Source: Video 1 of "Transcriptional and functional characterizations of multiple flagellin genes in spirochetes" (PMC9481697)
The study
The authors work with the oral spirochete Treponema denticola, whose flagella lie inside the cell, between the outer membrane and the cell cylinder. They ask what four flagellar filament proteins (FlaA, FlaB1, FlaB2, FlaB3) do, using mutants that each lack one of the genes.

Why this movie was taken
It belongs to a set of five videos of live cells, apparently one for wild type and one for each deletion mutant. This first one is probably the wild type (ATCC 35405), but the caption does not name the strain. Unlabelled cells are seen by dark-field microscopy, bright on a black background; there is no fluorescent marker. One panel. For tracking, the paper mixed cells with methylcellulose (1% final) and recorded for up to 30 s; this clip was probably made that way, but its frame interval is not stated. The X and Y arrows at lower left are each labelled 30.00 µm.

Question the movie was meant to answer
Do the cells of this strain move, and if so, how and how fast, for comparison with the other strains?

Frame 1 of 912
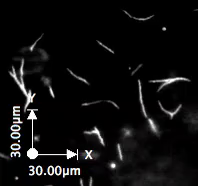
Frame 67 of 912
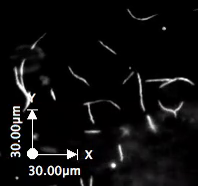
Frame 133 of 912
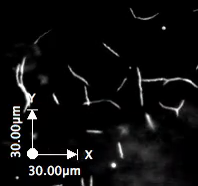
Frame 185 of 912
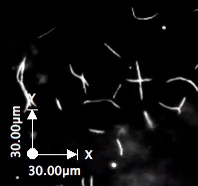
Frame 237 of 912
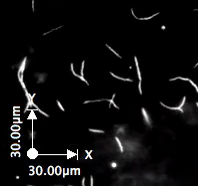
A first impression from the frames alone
Two cells travel in tandem with a nearly held gap, the rear one turning as the front one did. Seen: the bodies lie end to end in frame 1. The gap opens over about 200 frames, then stays near 6.5-10 µm (my estimate from the contact sheets) while both creep roughly 10 µm in the same direction. The rear cell first slopes one way, becomes upright, then tilts the other way by frames 859-911, resembling the earlier tilt of the front cell's leading half. The notes recorded only the early widening. Inference: recently separated daughters following one track in the methylcellulose, a thin unresolved tether (outer membrane or sheath), or one very long cell whose middle dips out of focus. Two independent slow cells could do this by chance.

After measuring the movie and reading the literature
Two spirochetes creep in line, gap not held
Two spirochete cells that start end to end creep the same way for a whole clip, but the gap between them opens, halves and nearly doubles again, and nothing seen shows that they are linked or that the rear cell follows a track left by the front one.

No test here could show what joins, or does not join, these two Treponema denticola cells: there is no membrane stain, no depth series, and the black level is clipped. What follows is one pair in one movie.

The first reader saw two cells end to end, creeping the same way with a nearly held gap, the rear one turning as the front one had. I tracked the facing poles and tilts through the 456 decoded frames.

The pair is real. The poles touch or nearly touch in frame 1, and the cells move 26 and 18 µm up-screen while bright dots hardly drift.

The held gap is not. It opens to 9.8 µm by frame 229, closes to 5.5 near frame 609, reopens to 10.4 at 837, then shrinks. The front cell runs at twice the rear's speed, stalls for about 250 frames while the rear catches up, then sets off again.

The turns have the same sense but not the same place: where the rear cell finally leans one way, the front cell had leaned the other. The rear pole does run close to the front cell's earlier path, but a straight line along its own first axis does nearly as well.

Several results speak for some shared motion. Speeds correlate at 0.50, up to 0.60 with a short lag, and 0.35 late; about 3 of 67 other pairs do as well. None of 9 other pairs of moving cells stayed within so small a range of separation, though these pairs were not chosen for lying in line or heading the same way. At the first widest gap the rear cell sped up as the front braked; the front stopped 2 of 2 times the gap reached about 10 µm. A link could do this, yet the front stayed stopped long after the gap had closed, and the second stop brought no such jump.

In Video 4, 1 of 1 joined pair followed comes apart and its gap only grows. So end-to-end parting occurs in this set without following. In-line pairs were not counted in the four other movies.

The source paper plots ring sizes and mean speeds only, and ten searches found no tandem spirochetes. The nearest opened paper is the source itself.

Conclusion: probably two neighbours, perhaps just parted, each creeping with its own stops. Separate motion is likely (0.7); sisterhood, guidance and a tether remain untested. Low interest.

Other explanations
1) Shared track or guidance in the methylcellulose (about 0.2). For: path overlap; with one distant bead subtracted it is 0.5 µm or less at 8 of 8 sampled frames from 241 to 801. Against: at six sampled later frames (raw), the rear pole is on average about 1.6 px from the front track and about 2.1 px from a straight line along its own first axis, so the overlap barely beats simple forward motion; the bead is about 45 µm away; the final tilts disagree.
2) Thin tether (about 0.07). For: the front stopped 2 of 2 times the gap reached about 10 µm; a rear speed-up at the first. Against: no rear speed-up at the second; the first stall outlasted the slack by some 250 frames; no light in the gap, but black is clipped to 0, so this is untested.
3) One long cell with an out-of-focus middle (under 0.03). Against: facing poles stay visible ends, no halo in 11-frame means, and the gap opens and closes by about 4 µm.
4) Flow or drift carrying both (about 0.03). Against: dots barely move; a cell 26-52 µm away moves up until frame 239 and then down while this pair goes up. That cell also ends tilted like the rear cell, but turned the other way first (12 to 23°), so it is weak evidence for a common turning cause.
A common handedness of turning near a surface was tested: 11 clockwise versus 3 in this movie, 2 versus 8 in Video 5, 3 versus 3 in Video 4: not consistent; tracks include fragments.
5) Chance pairing of unrelated cells is included in the best reading and not excluded.

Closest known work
Nearest opened: PMC9481697 (source; same movie and assay): mean speed only; pair motion is not described.
PMC13712777 (opened, keyword passages): flagellar patterning and cell division in Borrelia burgdorferi; no motion of parted daughters in the passages returned.
PMC3398590 (opened, passages): the T. denticola cfpA mutant, lacking filaments associated with cell division, is filamentous; no paired swimming.
PMC12070737 (opened, passages): T. denticola motility regulator; methylcellulose used for chemotaxis; no pairs.
PMC7434897 (search opening only, not opened): Leptospira cells reverse more often at a gel border; single cells.
Ten searches returned no paper on spirochetes keeping a gap. End-to-end separation after transverse division is established knowledge. Left as new: only a description of one loosely co-moving pair.

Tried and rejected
Kymograph and 11-frame means for a bridge: none, but blacks are clipped. Lagged speed correlation: peak at 0-40 frames, much shorter than the roughly 270-frame difference in turning. Path overlap: does not separate following from straight motion. Turning handedness in five movies: inconsistent. Null for gap holding: does not favour my reading among moving pairs (0 of 9), but is not matched for direction. The small-dot tracker in a check jumped to other objects and was discarded. Correction made on re-checking: the neighbouring cell is 26-52 µm away, and moved with the pair until frame 239, so it is weaker evidence than I first wrote.

